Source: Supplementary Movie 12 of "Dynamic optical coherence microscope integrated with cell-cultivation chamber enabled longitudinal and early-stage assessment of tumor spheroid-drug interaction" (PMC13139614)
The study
The authors put a small culture chamber (37 °C, 5% CO2) under a label-free dynamic optical coherence tomography (OCT) microscope and film living MCF-7 human breast cancer spheroids exposed to doxorubicin, tamoxifen or paclitaxel at several doses.

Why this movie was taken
It is the highest dose in the paclitaxel (PTX, a microtubule-stabilising drug) series. One 5-day-old spheroid in 10 µM PTX lies in a flat-bottom well. Both panels are 3D cut-away renderings of the same spheroid, re-centred at each time. Left, LIV: size of the OCT signal fluctuations over time, reflecting motion of scatterers inside cells. Right, OCDS: how fast the OCT signal decorrelates, sensitive to a particular range of scatterer speeds. In both, green is high and red is low. The static plate surface gives low LIV. There is no fluorescent dye. One volume every 4 h for 100 h; the printed 0 hr is 2 h after drug addition. Scanned field 1 × 1 mm; no scale bar.

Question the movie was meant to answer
Do the spheroid's size, shape and pattern of high and low signal change during treatment, and if so when and where?

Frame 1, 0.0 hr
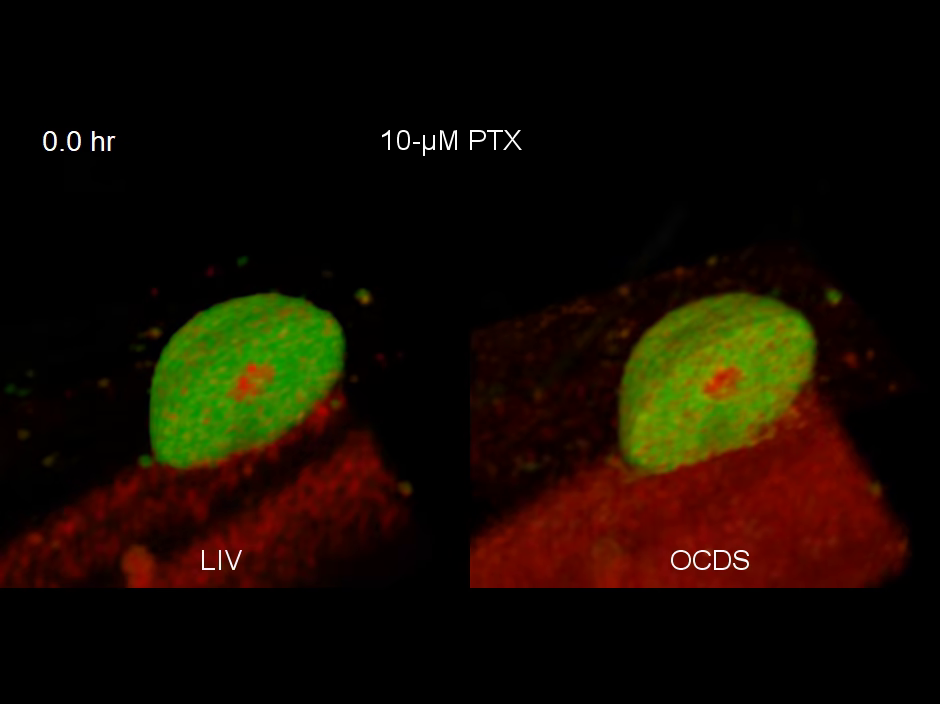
The spheroid is a compact ball of MCF-7 breast cancer cells joined by cell–cell adhesions, fed only by diffusion from the medium, so its outer cells are best supplied and its centre is poorest in oxygen and nutrients. Inside living cells, motors carry organelles and vesicles along microtubules and actin, and ATP-driven activity also jostles the cytoplasm; these moving scatterers make the OCT signal fluctuate (LIV) and decorrelate (OCDS). Paclitaxel binds β-tubulin and locks microtubules into stable bundles. In other work this stalls dividing cells in mitosis, often leading to death or abnormal exit, and it can disturb transport in non-dividing cells too. The experiment asks whether that damage shows up as altered motion, size or shape.

Two hours into 10 µM drug, the tissue still looks active and intact: the cut face has high LIV and OCDS nearly throughout, and the smooth, sharply bounded dome shows cells still holding together. Only a small central patch is low in both measures, so scatterers there move little. That core is probably starved, quiescent or necrotic cells that formed during the five days of growth, though this frame cannot exclude an early drug effect. Scattered low-signal specks in the rim suggest cell-to-cell variation. A few small particles nearby may be loose cells or debris.

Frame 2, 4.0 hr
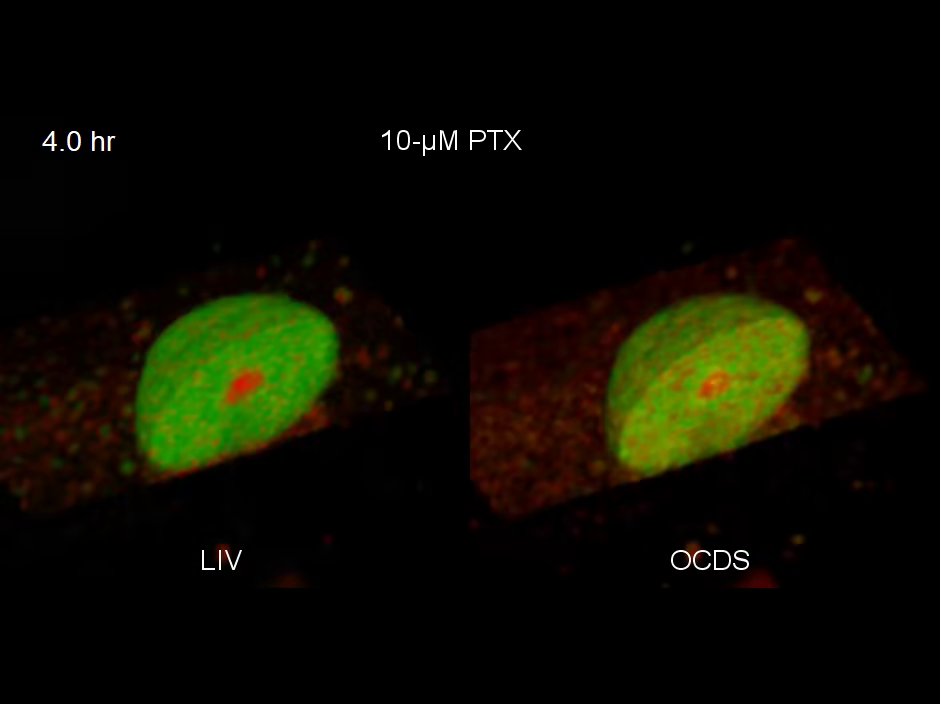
Six hours after drug addition, the spheroid is still holding its architecture and most of its intracellular motion. The dome keeps its size and smooth edge, so cell–cell adhesion is intact, and LIV stays high from surface to deep tissue around the same small low core. The core looks slightly tighter in LIV, and in OCDS it is smaller with a mixed-signal middle. A slightly different cut through an irregular core could explain this, so it is not evidence of recovery. OCDS across the cut face is perhaps a little lower and patchier, too little to call a slowing from one interval.

This lag is plausible: paclitaxel's main killing route needs cells to enter mitosis, and only a minority would do so in six hours. The drug may also still be diffusing inward. Stabilised microtubules need not stop organelle movement, so preserved motion does not mean the drug has failed to bind. The persistent core fits one that predates treatment.

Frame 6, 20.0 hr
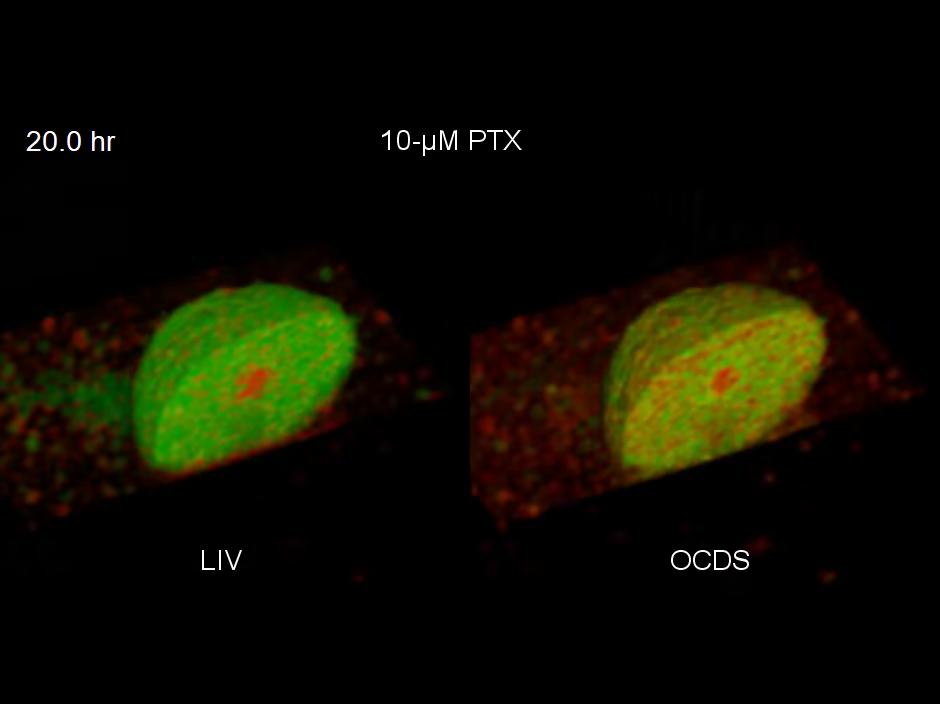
By 22 hours in drug, the cells' internal motion is changing in character, though it has not stopped. OCDS has drifted down across the cut face and outer surface over several time points, making the patchiness suspected at 4 hr look like the start of a trend. LIV stays high, with only a few more low specks. Scatterers therefore still move substantially, but fewer move in the speed range OCDS favours; they could be slower or faster than that range. Bundled microtubules altering organelle transport is a plausible cause, as is a growing fraction of mitotically arrested cells, but neither is visible here.

The tissue is not collapsing: the dome is slightly larger than at 4 hr, mostly since 12 hr, and slightly rougher. Residual growth, cell swelling or rounding, or a shifted cut could explain this. The central core disappears from the section at 12 hr and returns, most likely a sectioning effect rather than recovery, and has not spread.

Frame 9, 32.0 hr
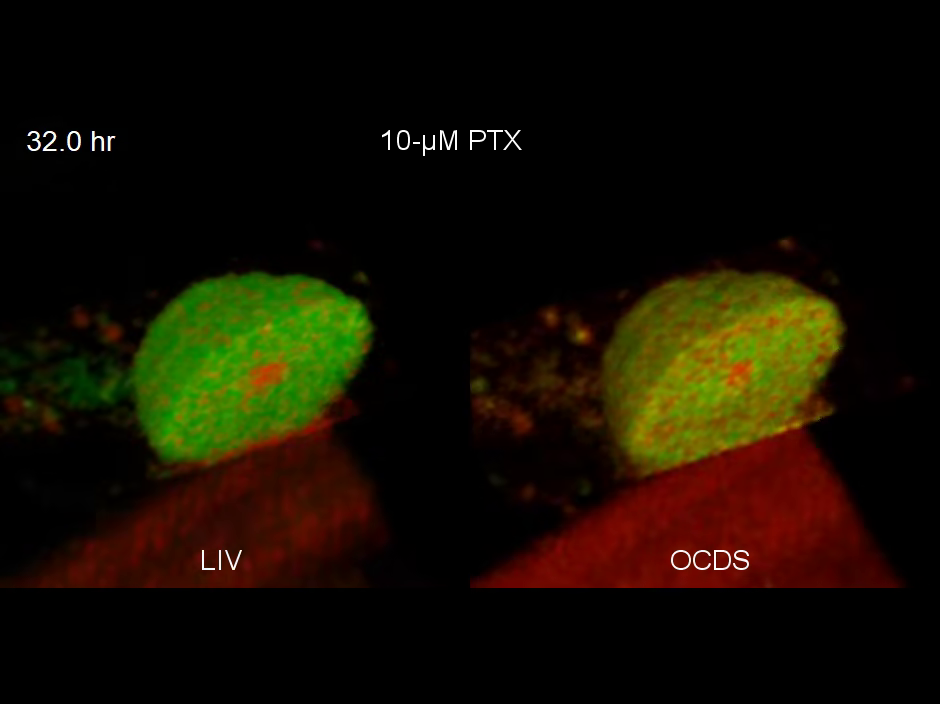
The spheroid is still absorbing the drug's effect without breaking down: 34 hours into treatment its cells remain attached and moving, but their motion is becoming less uniform. LIV stays high overall, yet low-signal specks are now somewhat more numerous across the cut face, well outside the core. OCDS stays at its reduced level and looks coarser-grained, with low and high patches side by side. That mosaic would fit cells responding out of step, since paclitaxel catches each one as it reaches mitosis; single cells and mitotic arrest cannot be identified here.

The dome is slightly broader and its edge bumpier. Swollen or rounded surface cells with looser contacts could cause this, as could residual growth, but no clear shedding is visible. The core fades at 28 hr, almost vanishing in OCDS, then returns at its former size, supporting a sectioning effect. There is thus still no sign of an expanding dead centre. The broad low-signal sheet now below the spheroid is most likely the static plate, not tissue.

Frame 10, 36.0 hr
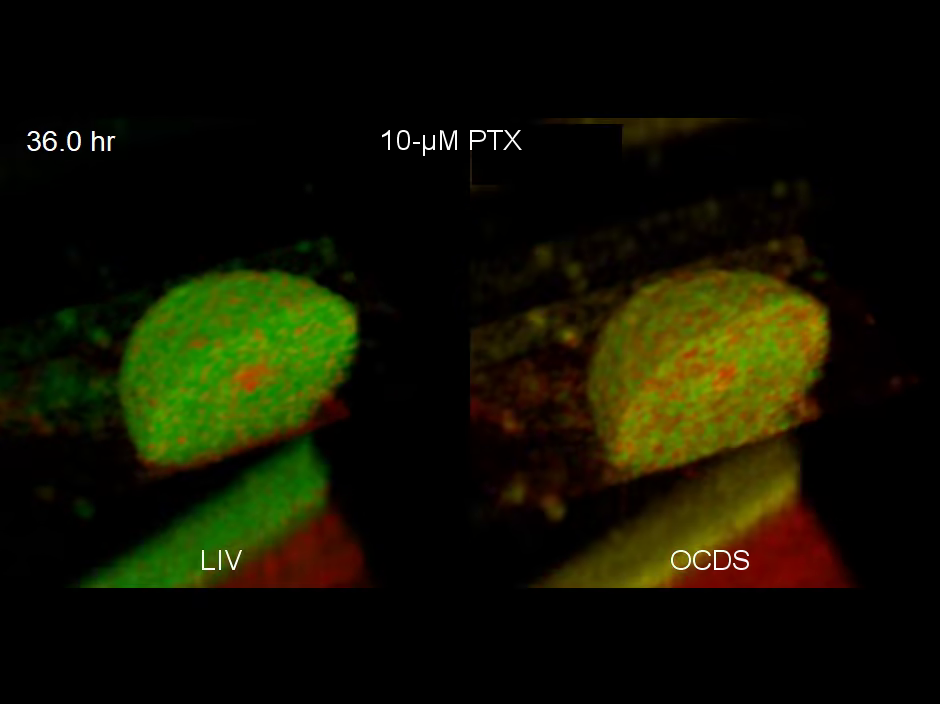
At 38 hours in drug, the spheroid is still intact, and its cells' motion is becoming slightly more uneven, mainly in the speed range OCDS favours. Low-OCDS patches are somewhat more widespread across the cut face, so the core stands out less from its surroundings even though it has not grown. Low-LIV specks now also dot the outer surface, but they are no denser across the cut face, where most tissue keeps high LIV. Altered motion therefore seems to be appearing at scattered sites rather than spreading outward from the starved centre.

That pattern fits paclitaxel affecting individual cells at different times, probably through mitotic arrest, abnormal exit or early death, but none of these can be resolved here, and one interval is a small step. The dome is marginally broader again: the cut spheroid's long axis is now about 15% above its 0 hr value, so residual growth or cell swelling may still be adding width, and there is no clear shedding. The uniform high-LIV band over the plate lies outside the tissue and is probably an imaging artefact, not migrating cells.

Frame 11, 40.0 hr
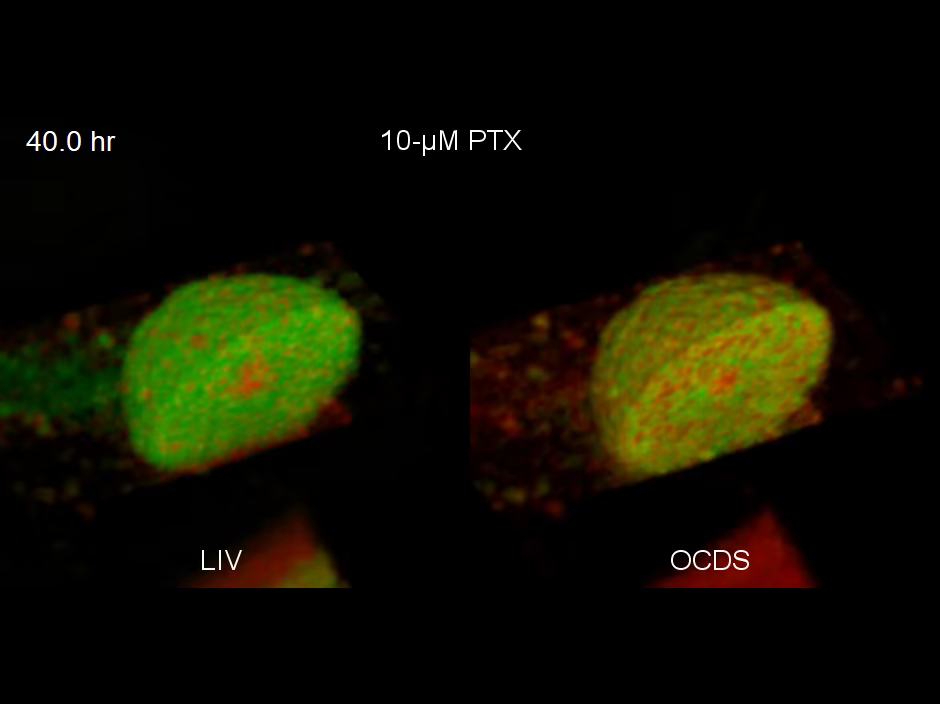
At 42 hours in drug, the spheroid is holding steady: its cells remain attached and internally active, and the patchy slowing has neither clearly advanced nor receded. LIV is high across nearly all the tissue, with low specks at least as frequent as at 36 hr on the outer surface and still sparse on the cut face. OCDS keeps about the same reduced level and a similar share of low patches, although the core stands out a little more. The unevenness described at 36 hr has therefore lasted through a second volume, which makes a single-frame fluctuation less likely without yet establishing a trend.

The core is about the same size, with a slightly more ragged LIV edge, so death is not visibly spreading from the centre. The dome keeps its size and its slightly bumpy outline, so surface cells are not visibly loosening further. Drug-arrested or abnormally exited cells could remain in place with active cytoplasm, so stable motion does not mean normal division. The band over the plate has shrunk to a sliver at the edge of the field, supporting an artefact; the dimmer high-LIV haze beside the spheroid, seen since about 16 hr, is still there.

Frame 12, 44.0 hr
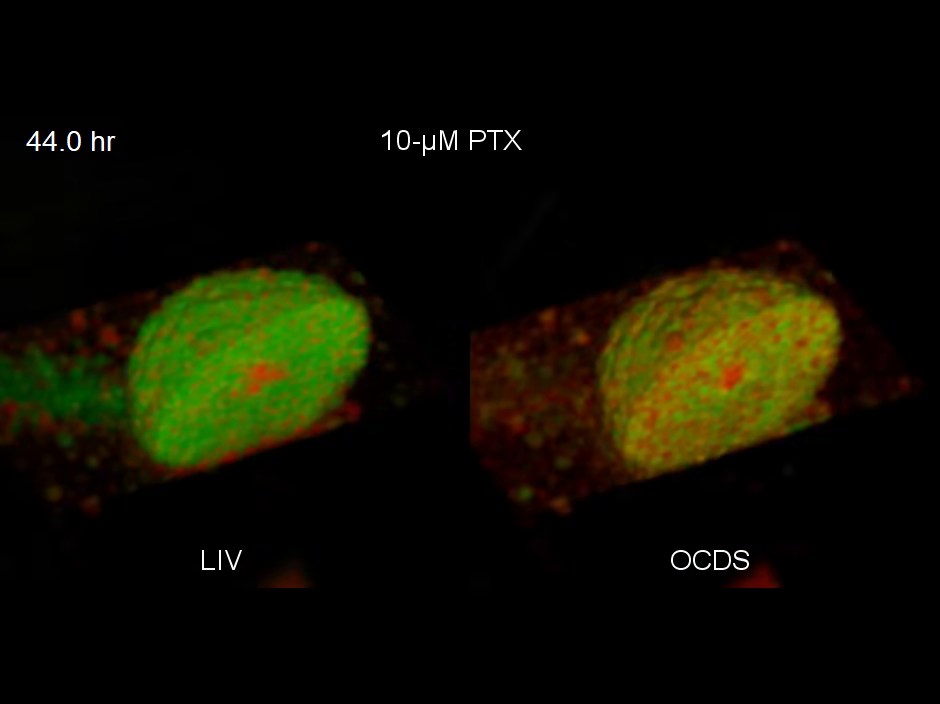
At 46 hours in drug, the spheroid remains a cohesive, internally active tissue, with its surface perhaps becoming more uneven. LIV stays high through most of the cut face, so scatterers still move in most cells, while OCDS is slightly lower than at 40 hr and keeps its mixed texture. The low core is more solid and sharply bounded in OCDS but about the same size in both measures. A cut passing more squarely through it explains this as well as further slowing there, and death is not visibly spreading outward.

The dome keeps its overall size, but its outer surface now shows ridges and grooves. Rounded or swollen surface cells could cause this, as could slight motion between scans. A small low-OCDS patch on the surface has no clear LIV counterpart, so it is not evidence of local death.

The dim high-LIV haze beside the spheroid was already there before the band over the plate appeared at 36 hr, so it is not a remnant of that band. Without matching high OCDS it is probably an artefact too.

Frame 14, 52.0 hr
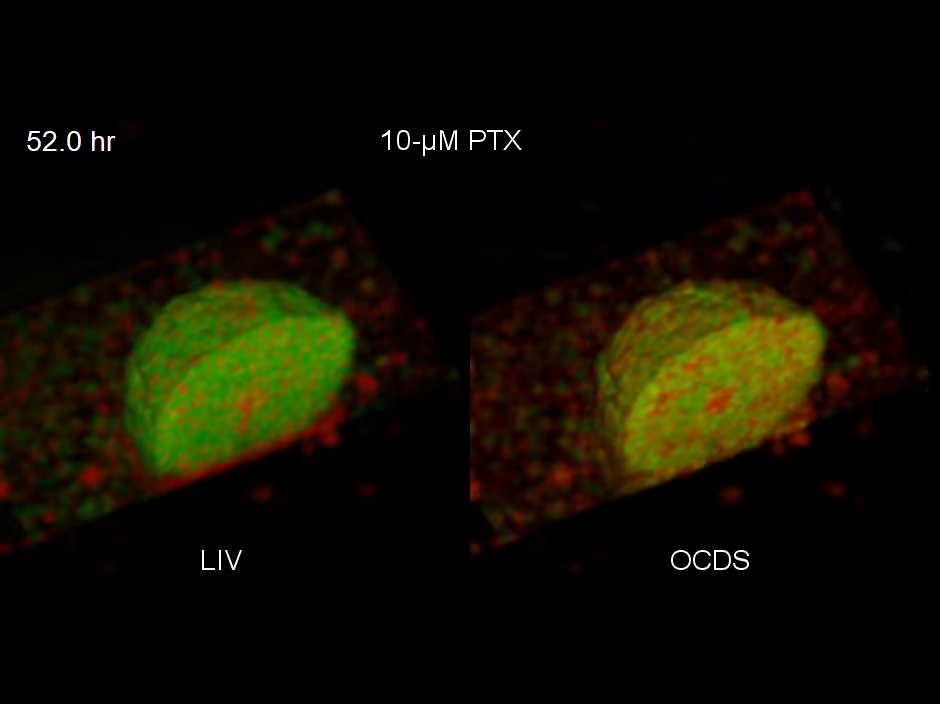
At 54 hours in drug, the spheroid is still a cohesive tissue with active cytoplasm, and its starved centre is not expanding. LIV remains high across most of the cut face, with low specks slightly more numerous and spread through tissue well away from the core. The core itself is narrower and more broken up in LIV. OCDS keeps its mixed level and is no lower than at 44 hr, so its early decline appears to have levelled off. A cut through the core's edge is likelier than recovery there.

The dome looks slightly narrower, after the broadening seen by 32 hr. Slowed proliferation with some cell loss could cause this, but the cut also sits differently, so shrinkage is unproven. More low-signal particles lie on the plate and near the spheroid's base. They could be shed dead cells or debris, but more of the plate is in view and no cell is seen detaching.

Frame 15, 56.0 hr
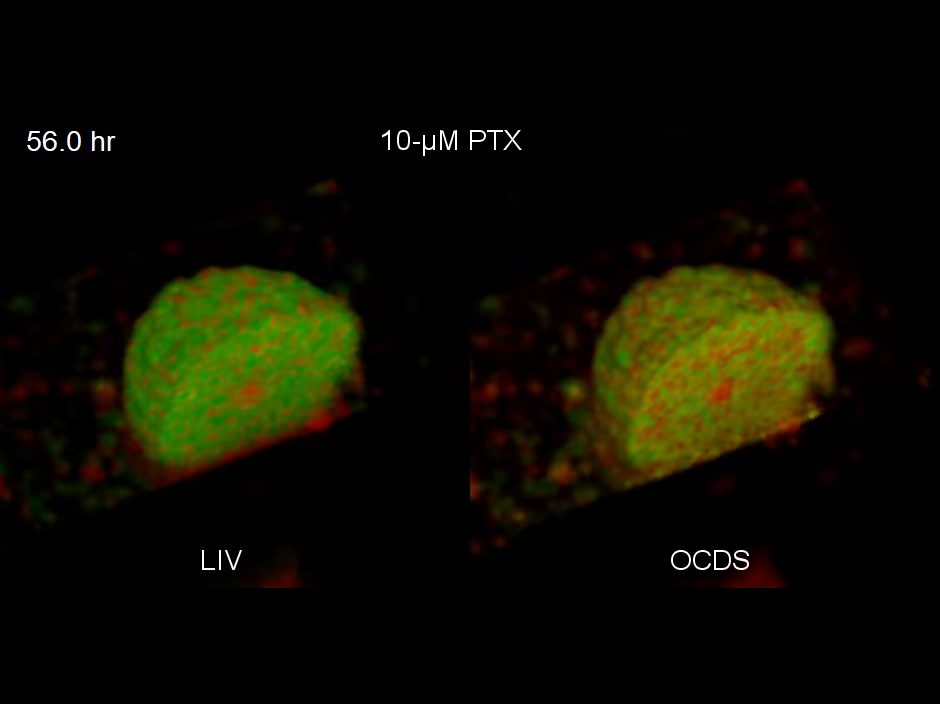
At 58 hours in drug, the spheroid's cells still hold together and move internally, but slowing is again appearing at scattered sites, now clearest at the surface. Low-LIV specks dot the outer dome far more densely than at 52 hr, and OCDS across the cut face is somewhat lower and patchier. Outer cells are the best supplied, so starvation is an unlikely cause. Paclitaxel acting on cells one by one, through mitotic arrest, abnormal exit or early death, is plausible but not resolved here. A similar surface speckling was present at 36–40 hr and largely gone by 48 hr, so this needs to persist before it counts as a trend.

The core is compact again in LIV and no larger, so low motion is not spreading from the centre. The dome is taller and bumpier because more of it lies behind the cut, but the narrowing noted at 52 hr has persisted: the cut spheroid's long axis is still about 5% shorter than at 44–48 hr. Slight shrinkage after growth stopped is therefore possible, though volume is not measured. Fewer particles show on the plate, but the plate itself is rendered more faintly, so this says little about shedding.

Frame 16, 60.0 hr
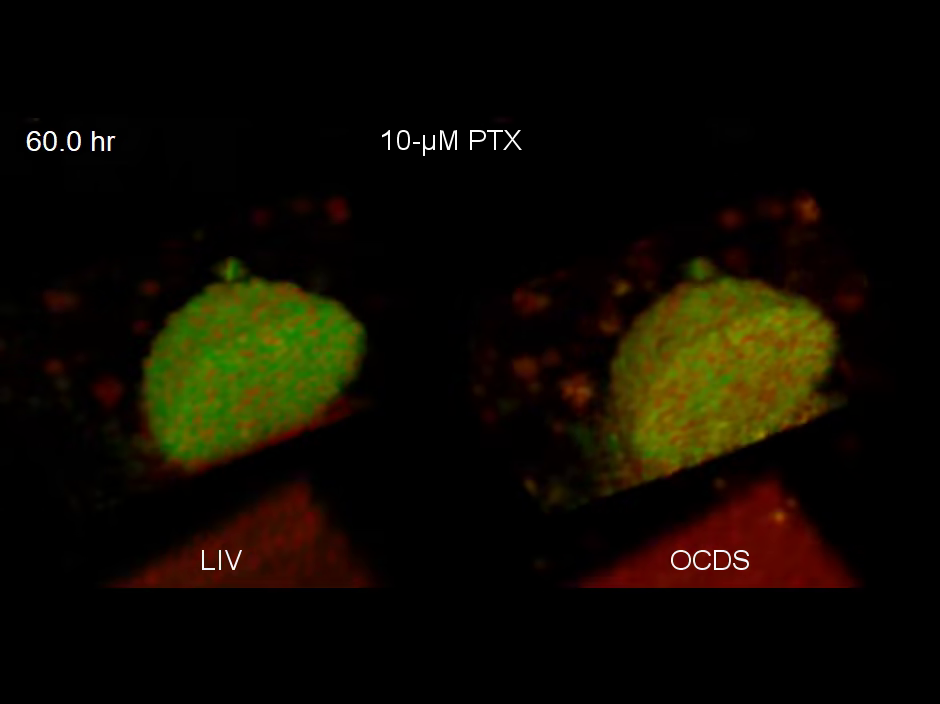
At 62 hours in drug, the spheroid remains cohesive and most of its cells still move internally, but slow sites are scattered through the tissue. Low-LIV specks are now fine and numerous across the cut face, while high LIV persists between them. OCDS keeps its mixed, reduced level. This favours uneven slowing among cells over a general shutdown, perhaps because some have stalled or died while their neighbours remain active. The exposed outer dome keeps some specks, but too little of it shows to confirm the surface trend from 56 hr.

The low core is gone from both measures, and its place even holds some higher OCDS. Less of the dome now lies behind the cut, so the section probably misses the core; revival of starved cells is unlikely. The same shift could explain the slightly smaller profile, so shrinkage remains unproven.

A small high-LIV body has appeared at the top of the dome. It could be a loosening cell cluster or a settled particle, but no detachment is seen.

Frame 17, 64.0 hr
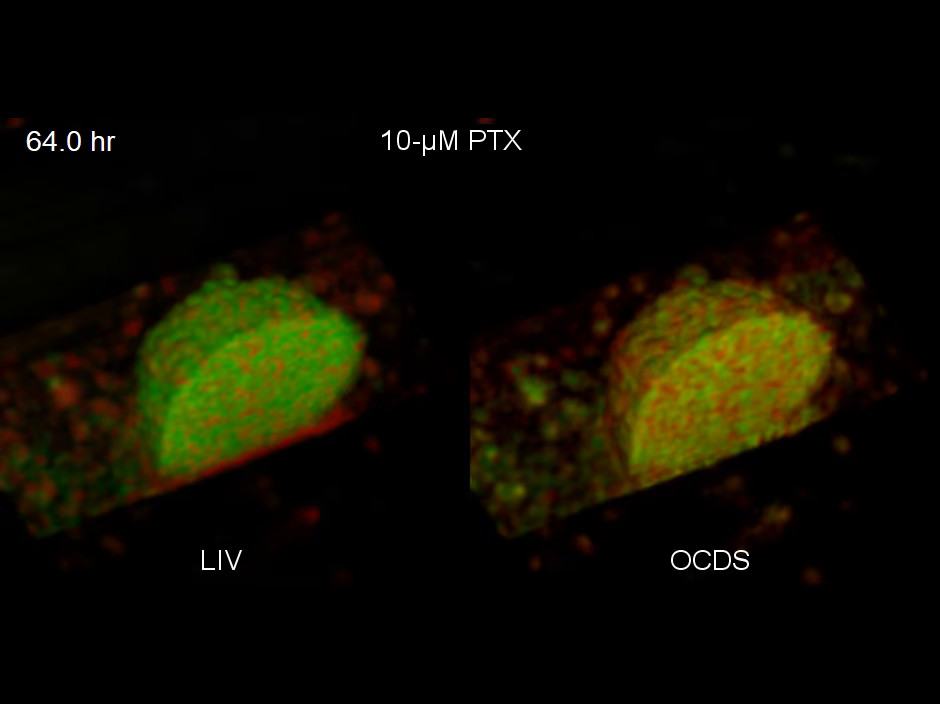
At 66 hours in drug, the spheroid still holds together and its interior stays active, while slowed sites persist among its outer cells. LIV remains high across most of the cut face, with scattered low specks. OCDS there is mixed, but low patches are much denser on the outer dome, where low-LIV specks also remain. This modestly supports the surface trend from 56 hr; cell-by-cell drug injury is a plausible cause.

The low core is still missing. The dome looks more exposed because its edge against the cut is rendered more sharply, but about as little of it lies behind the cut as at 60 hr, so a section that misses the core remains the simplest explanation. Renewed motion of starved cells would be a less likely one.

Many more rounded bodies surround the spheroid, some with fairly high OCDS. They could be shed cells or fragments, as paclitaxel killing might produce, but the plate region is also rendered differently and no detachment is visible. The small body atop the dome persists, and the spheroid's overall size is little changed.

